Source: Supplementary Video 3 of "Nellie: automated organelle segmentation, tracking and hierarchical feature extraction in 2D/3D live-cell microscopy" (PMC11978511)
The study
The authors present Nellie, software that segments organelles in fluorescence movies, places markers inside them, links the markers between frames and interpolates the motion of points within the organelles.

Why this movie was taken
It is one of six example movies of different labelled structures and microscopes, matching a zoomed region in Extended Data Fig. 3. It comes from a 3D light-sheet timelapse of a cell with fluorescently labelled mitochondria (grey, brighter where there is more label). The caption says the software's interpolated tracks are shown; none are evident in the first and last frames, and their colour code is not stated. The large view is an enlargement; the white-bordered inset at top right appears to show a wider view. No treatment is mentioned. The cell type is not stated for this movie; the paper's own light-sheet mitochondria were in human U2OS cells (COX8A-mEmerald), filmed at one volume per second. No clock or scale bar is visible, and the frame interval here is not stated.

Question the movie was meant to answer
How do the labelled mitochondria move, if at all, and how do the drawn tracks relate to that motion?

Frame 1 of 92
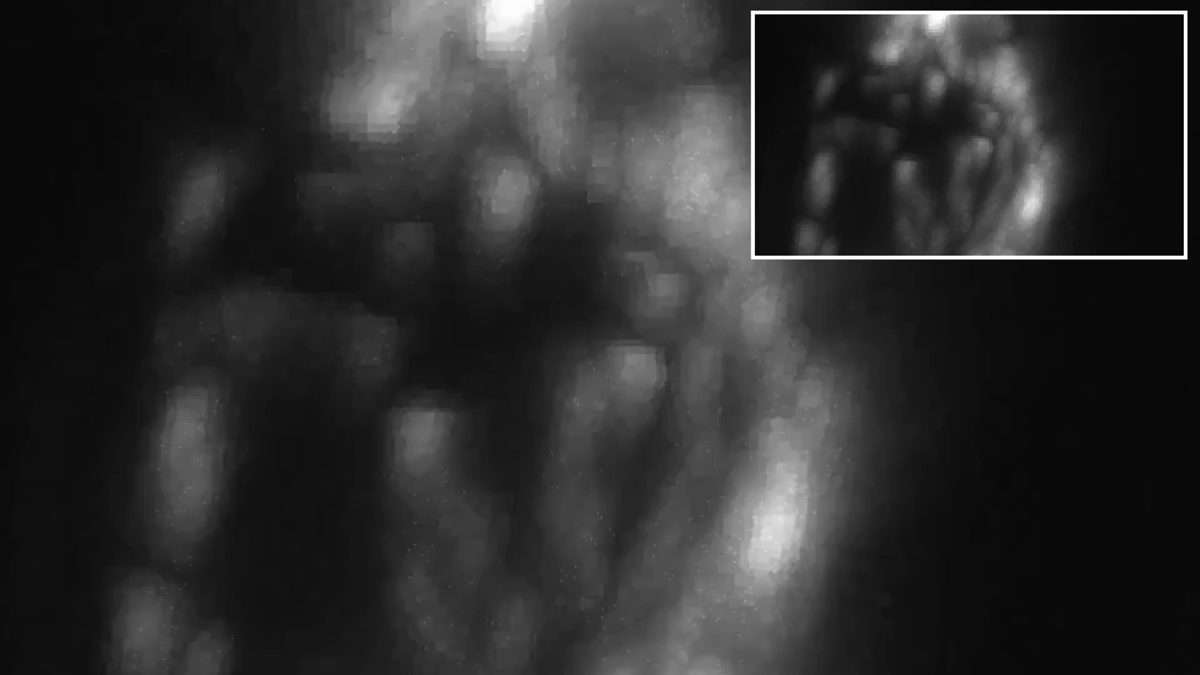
The mitochondria of one region of a cell fill this view, each a double-membraned compartment that makes ATP and moves, bends, divides and joins with its neighbours. In mammalian cells generally, kinesin and dynein haul mitochondria along microtubules through Miro and TRAK adaptors, while tethers to ER and actin hold many in place; Drp1 drives fission, and mitofusins and OPA1 drive fusion. If this is the paper's U2OS line, the COX8A-mEmerald label marks the mitochondria from inside, so brightness reports how much labelled mitochondrion lies along the line of sight, not membrane potential. The recording asks how points within these organelles shift, which separates directed transport from jitter, whole-cell drift and shape change.

At the start the population is mixed: short, separate rods lie along one flank, longer tubules run roughly parallel through the interior, and mitochondria crowd into a brighter, unresolved band along the opposite flank. That band ends at unlabelled space, probably the cell's edge. The shared alignment suggests tubules following a common cytoskeletal direction, though no microtubules are labelled. The compact round bodies could be fragments or tubules seen end-on, and blur leaves apparent gaps and contacts uncertain. No tracks are drawn yet, and a single frame cannot show which mitochondria are moving.

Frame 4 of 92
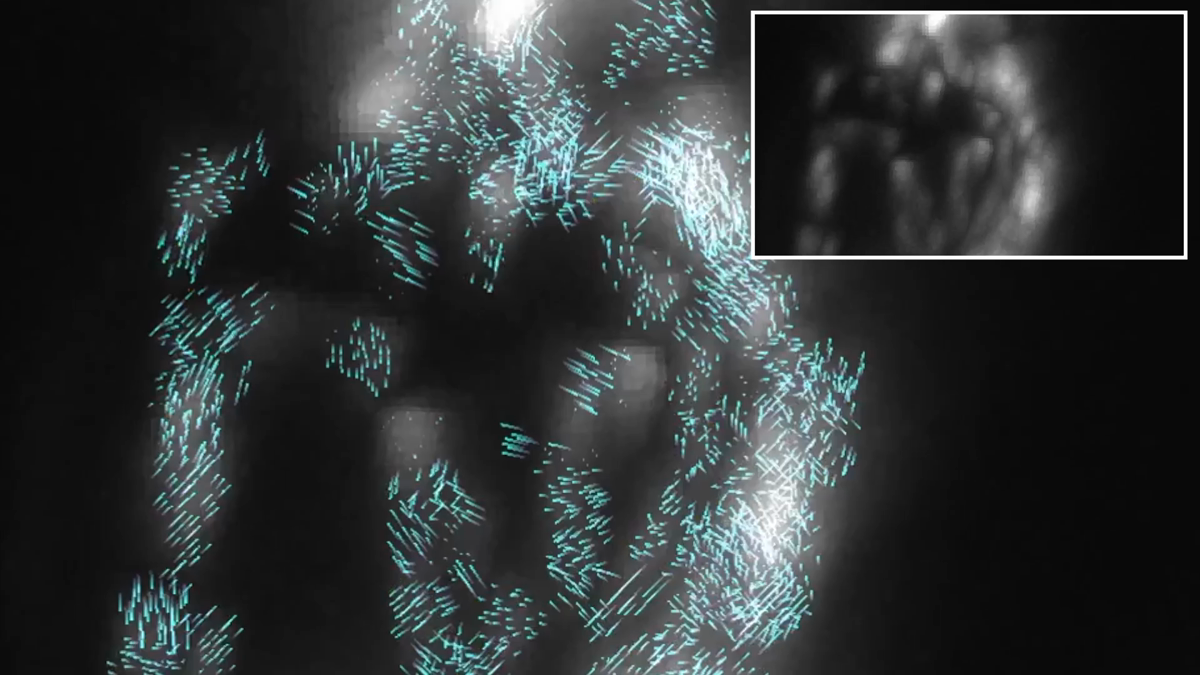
The mitochondria make one small rearrangement here, unevenly, with no clear fission, fusion or long-range transport. They look unchanged until the latest frame. The long flank rod then shifts along its axis by about a twentieth of its length, toward the uppermost rod, and the brightest mitochondrion in the crowded band moves a similar small distance along the band in the same general direction. A faint compact body in the upper interior dims, probably by tilting or changing depth. The cell as a whole shows no drift, so these are movements of individual organelles under local cytoskeletal forces, whether from motors or from pushing and bending.

The first tracks appear together with this step. They are short and roughly parallel within a patch, but differ between neighbouring mitochondria and even along one tubule, as local displacements should. On the long flank rod they lie obliquely along the rod, close to its actual shift. Agreement within a patch is weaker evidence, because interpolation spreads motion from a few markers to nearby points. In the crowded band the tracks cross, perhaps because mitochondria overlap in depth. The rounded ends of two interior tubules carry few or no tracks, yet one of them slips sideways, so an untracked end is not necessarily still.

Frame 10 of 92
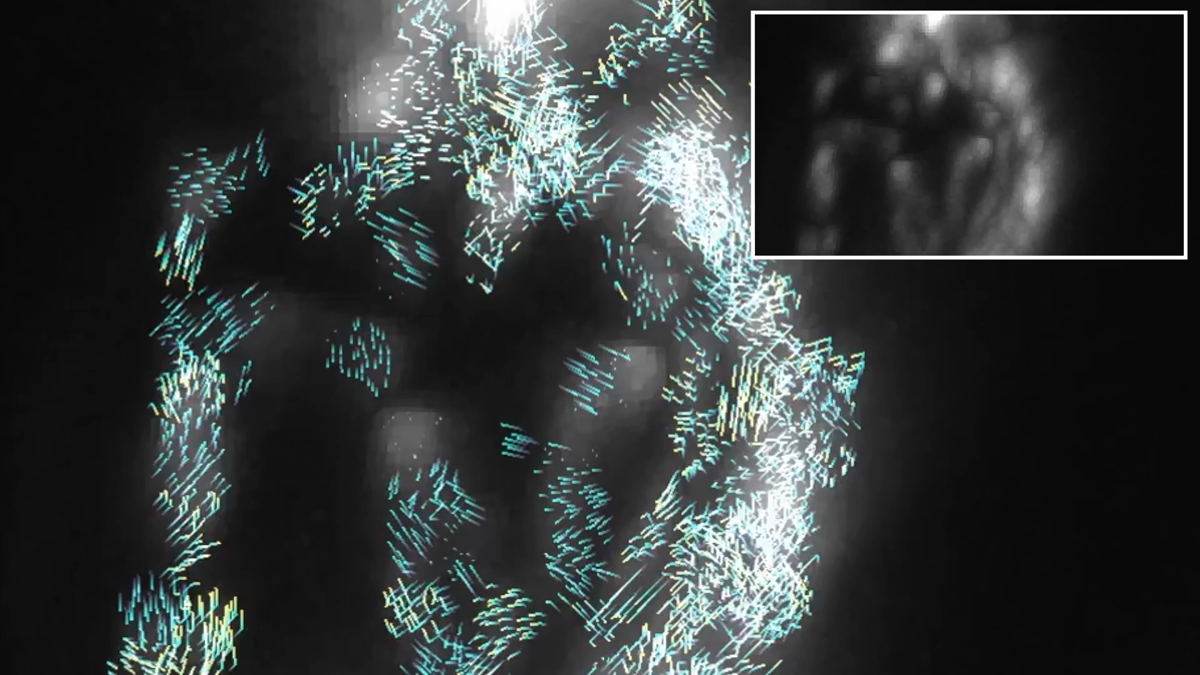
The mitochondria take one more uneven step, and one of them now travels: the inner of the two lowest flank bodies moves up the flank toward the long rod by about half its own width. The long rod and the band's brightest mitochondrion creep on in the direction they took in the previous step. Repeated movement one way fits a motor pull or a slow directional push better than random jostling, although two steps cannot settle it. The faint compact body in the upper interior brightens again, so its earlier dimming was not a loss. No fission or fusion is clear. Organelles and tracks stay fixed until the latest frame and then change together, so each recorded volume is shown for several frames, and the earlier stillness says little about how steady the mitochondria are.

The new step is unevenly tracked. Segments multiply in the crowded band, the bright cluster and parts of the flank rods, while much of the two interior tubules gains few. On the travelling flank body the new segments run along its path, and parallel segments on the band's inner side follow the shift of the bright mitochondrion beside them, so tracks and organelles agree there. Elsewhere many new segments meet old ones at an angle, which could be changes of direction or errors in locating and matching points.

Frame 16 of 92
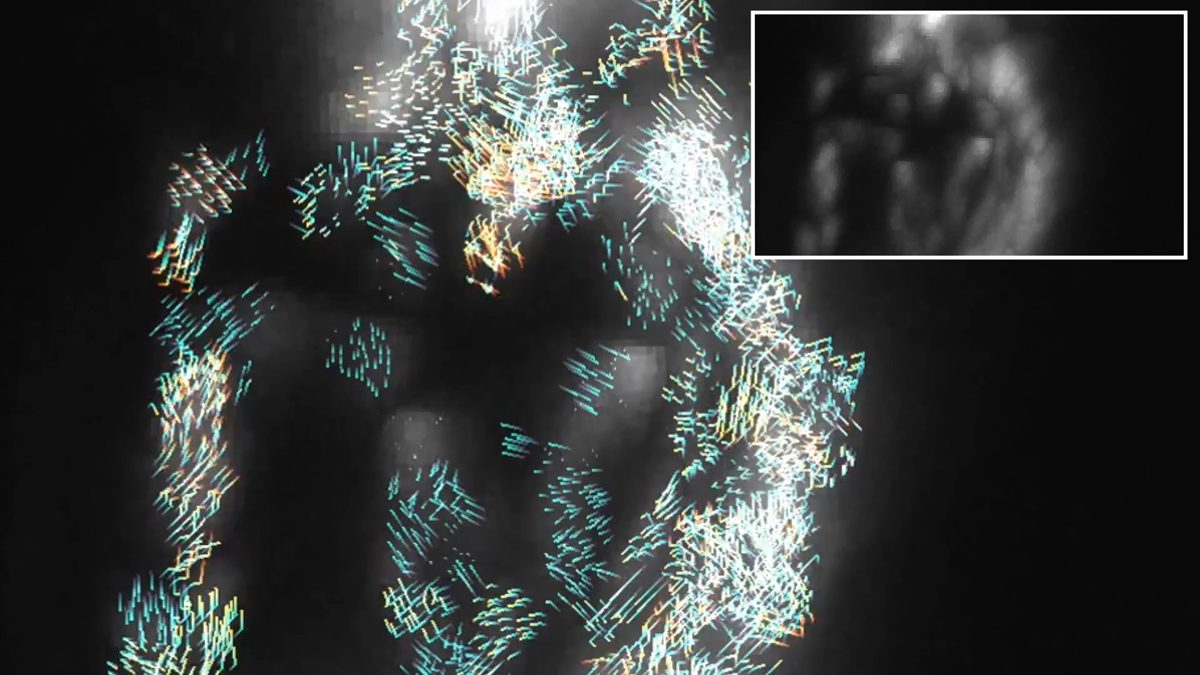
Two mitochondria change clearly in this step. The inner of the two lowest flank bodies moves again toward the long flank rod, by more than half its own width, so its two steps run the same way, as a short motor-driven run would. In the crowded band, the brightest mitochondrion loses about a quarter of its peak brightness and its signal spreads more evenly along the band. It may be sliding, stretching or turning in depth; the total signal in the view barely falls, so bleaching does not explain it. The rest keep their layout, with no clear fission or fusion. Everything holds until the latest frame, six frames after the last step, which supports my reading that each recorded volume is repeated.

The tracks capture little of this. New segments gather on the long and uppermost flank rods, the lower part of the bright cluster and parts of the crowded band, but the travelling flank body gains almost none. On the uppermost rod, new segments run obliquely across the earlier ones, yet the rod itself shifts only slightly and at a steep angle to them. That crossing is therefore weak evidence that the rod changed direction, and a matching error could produce it. The interior tubules gain almost no segments although one rounded end dims and the other brightens, so missing tracks there do not prove stillness.

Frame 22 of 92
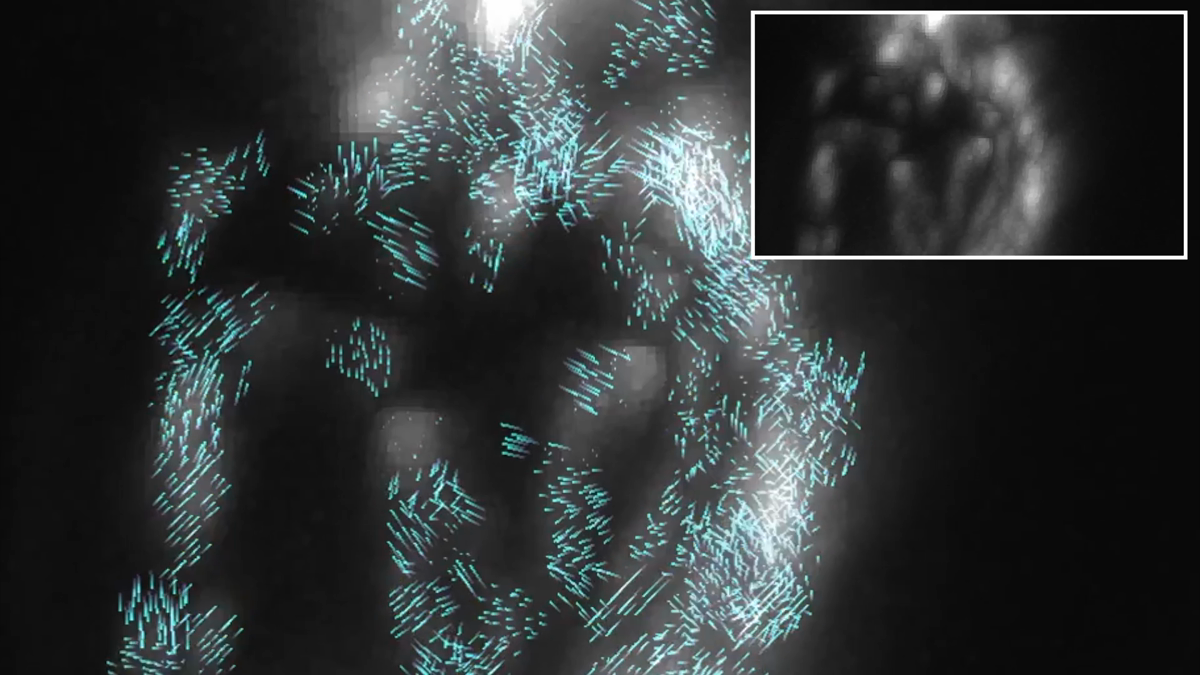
The mitochondria go back through the last step rather than making a new one: the movie is playing the same volumes backwards. They return to the arrangement shown from frame 10, in one change about halfway through the interval. The low flank body drops back toward the field's edge, the brightest band mitochondrion regains its peak, and the rounded end of the interior tubule that dimmed recovers. The apparent return is therefore not evidence of elastic recoil on tethers, and no new transport, fission or fusion is shown. The tracks disappear in two steps, newest segments first, leaving the oldest set in place, whereas fading trails would normally lose their oldest parts first. Only the first loss coincides with a change in the mitochondria; at the second, in the latest frame, the organelles stay exactly as they were.

With later segments gone, the first displacement is easier to read. In the upper crowded band, mitochondria carry mostly parallel tracks along the band, while tracks lower down cross and each interior tubule points its own way. That still argues against uniform whole-cell drift and fits local forces on separate organelles, probably from the cytoskeleton, though interpolation can make neighbouring points look more coordinated than they are.

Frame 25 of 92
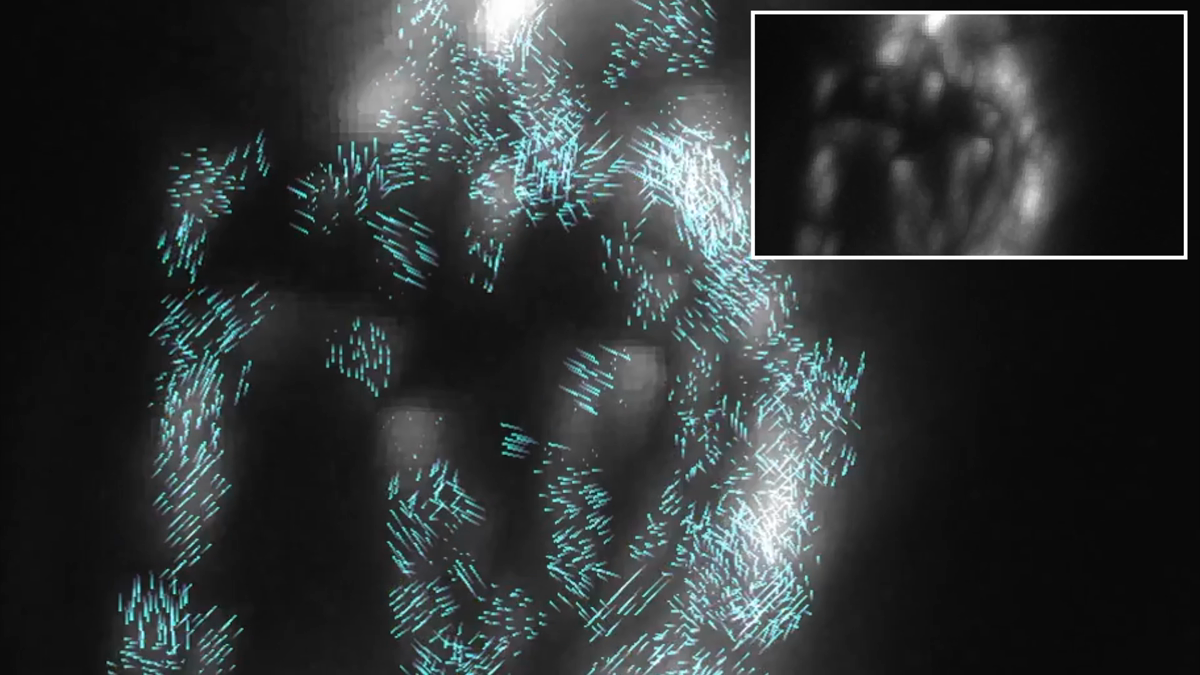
The mitochondria run back through one more step late in the interval, returning to the arrangement they held from frame 4 to frame 9. The long flank rod slips back along its axis, the brightest part of the crowded band moves back along the band and strengthens, the low flank body sinks further toward the field's edge, and the faint compact body in the upper interior dims. These are the earlier displacements seen in reverse, so they are not organelles settling into new positions, and no new transport, fission or fusion is shown.

The oldest tracks stay exactly where they were while the mitochondria beneath them change. They therefore mark a displacement between two volumes rather than current position, and a mismatch between track and organelle before this change is not evidence of a tracking failure. The tracks now lie over the volume on which they were first drawn, which is the proper place to compare them with the organelles.

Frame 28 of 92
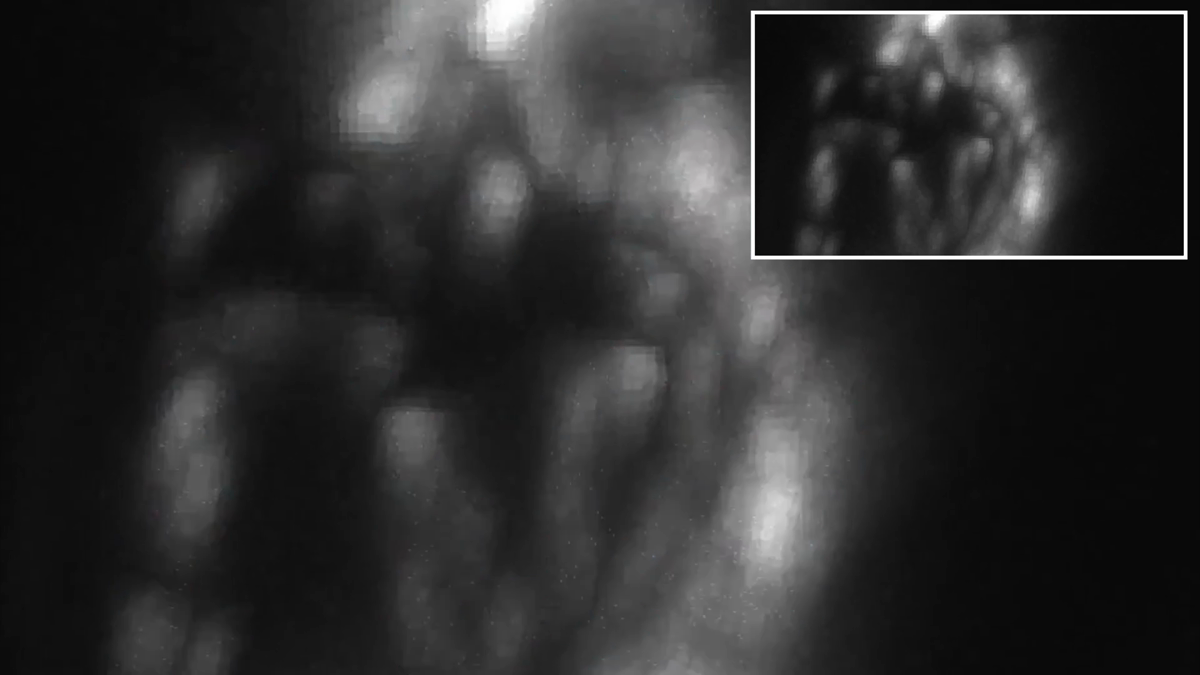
The mitochondria show no movement, fission or fusion here. Their tracks vanish together in the latest frame, while every organelle keeps the position it had, in the same arrangement shown from frame 4 to frame 9. Only the drawing has changed, so the loss of tracks does not mean the mitochondria stopped moving.

With the tracks gone, the upper crowded band separates into compact bodies and dimmer strands, one interior tubule shows a hooked end, and a faint arch links the flank rods toward the interior. Tracks over the arch's two ends had pointed in different directions. A single mitochondrion that bent or rotated could explain this, as could two that overlap in depth, or a matching error in such dim signal. Other tracks lay over very dim areas, perhaps following mitochondria at other depths. The dense tracks had also made the band look brighter than its label alone.

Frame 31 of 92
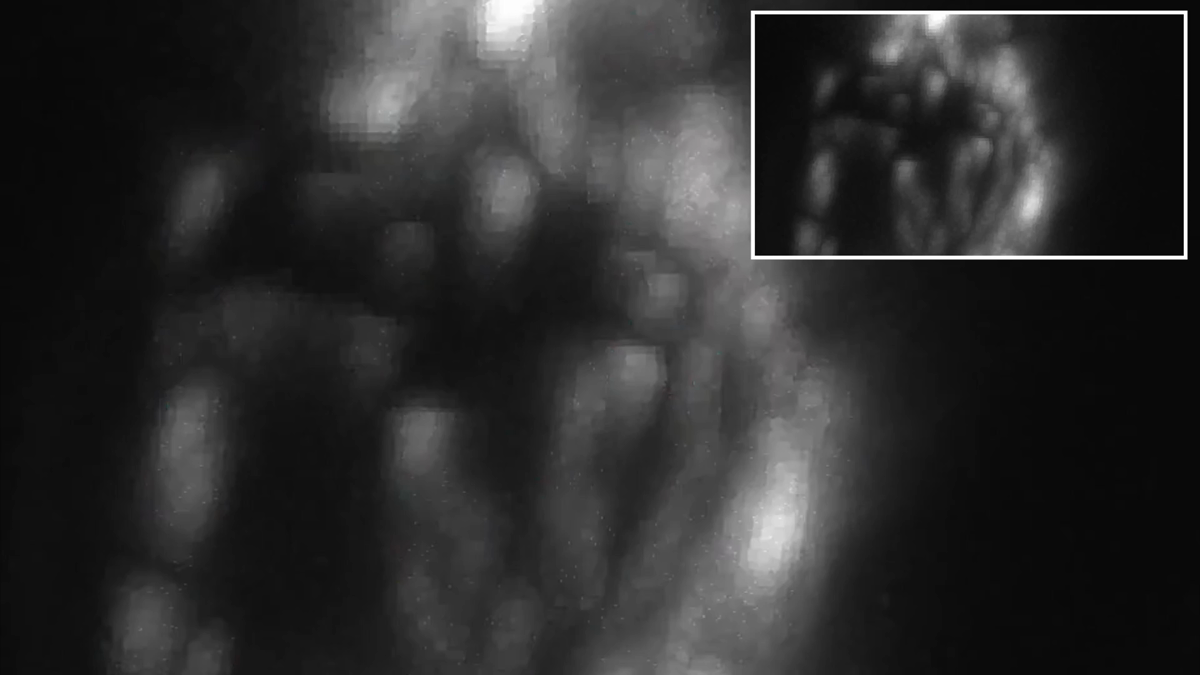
The mitochondria return in one jump to their starting arrangement: they now match frame 1 organelle by organelle, so backward playback has reached the first recorded volume. The step is about as large as the earlier ones and equally uneven. In the upper interior, one faint compact body gives way to a dim streak while another stands out closer to the centre, probably mitochondria tilting or changing depth, though their identity is open. In the crowded band, a small bright body dims and the brightest mitochondrion shifts slightly along the band. The uppermost flank rod and the hooked tubule's end barely move, and the faint arch persists, so local forces on individual organelles explain the step better than whole-cell drift. No fission or fusion is clear.

This is the first displacement seen in reverse and free of tracks. In real time the brightest mitochondrion and the long flank rod moved the opposite way, toward the upper band and the uppermost rod. The match to frame 1 comes from replay and says nothing about recoil or reversibility of the movement.

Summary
Mitochondria make ATP and, in mammalian cells generally, are moved along microtubules by kinesin and dynein, held by ER and actin tethers, and reshaped by fission and fusion. At frame 1 the labelled mitochondria form short flank rods, roughly parallel interior tubules and a crowded band, probably near the cell edge. Only four recorded volumes are shown, with steps at frames 4, 10 and 16. The long flank rod and the brightest band mitochondrion creep the same general way, and the inner of the two lowest flank bodies moves toward the long rod in the last two steps, by about its own width in total. At frame 16 the brightest mitochondrion loses about a quarter of its peak brightness. No clear fission or fusion appears. The movie then runs backwards to the starting volume at frame 31, while tracks vanish newest first, and the same cycle repeats to the end. The repeats add no new observations, and without a clock or scale no speeds can be given.

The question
The mitochondria do move, locally and unevenly, with no whole-cell drift. Most shift by a small fraction of their length; one flank body travels further, in a consistent direction. Each set of tracks marks the displacement between two successive volumes, not present position: at frame 25 the mitochondria change beneath unmoved tracks. Tracks follow the organelles well in places, such as the low flank body at frame 10 and, approximately, the long flank rod at frame 4. They fail or disagree elsewhere: that flank body gains almost no tracks in its largest step (frame 16), one interior tubule end slips sideways untracked, and the uppermost rod's newest tracks lie at a steep angle to its slight shift. Absence of tracks therefore does not mean stillness. The backward leg is not evidence of recoil.

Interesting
First, the low flank body moves the same way in its last two steps. A short motor-driven run could do this, as could a push from neighbours or sliding into view from the field's edge; confidence is low to moderate. A longer recording over a wider field, with nocodazole or latrunculin, would separate microtubule from actin contributions.

Second, a faint arch links the flank rods toward the interior, and tracks over its two ends point in different directions. One mitochondrion may be bending or rotating, two may overlap in depth, or dim points may be mismatched; confidence is low. Photoactivating a matrix marker at one end would test continuity.

Third, the brightest band mitochondrion shifts along the band in successive steps, then its signal spreads and its peak falls. It may slide or stretch along shared microtubules, or turn in depth; confidence is low. Views through the volume, with labelled microtubules, would tell these apart.

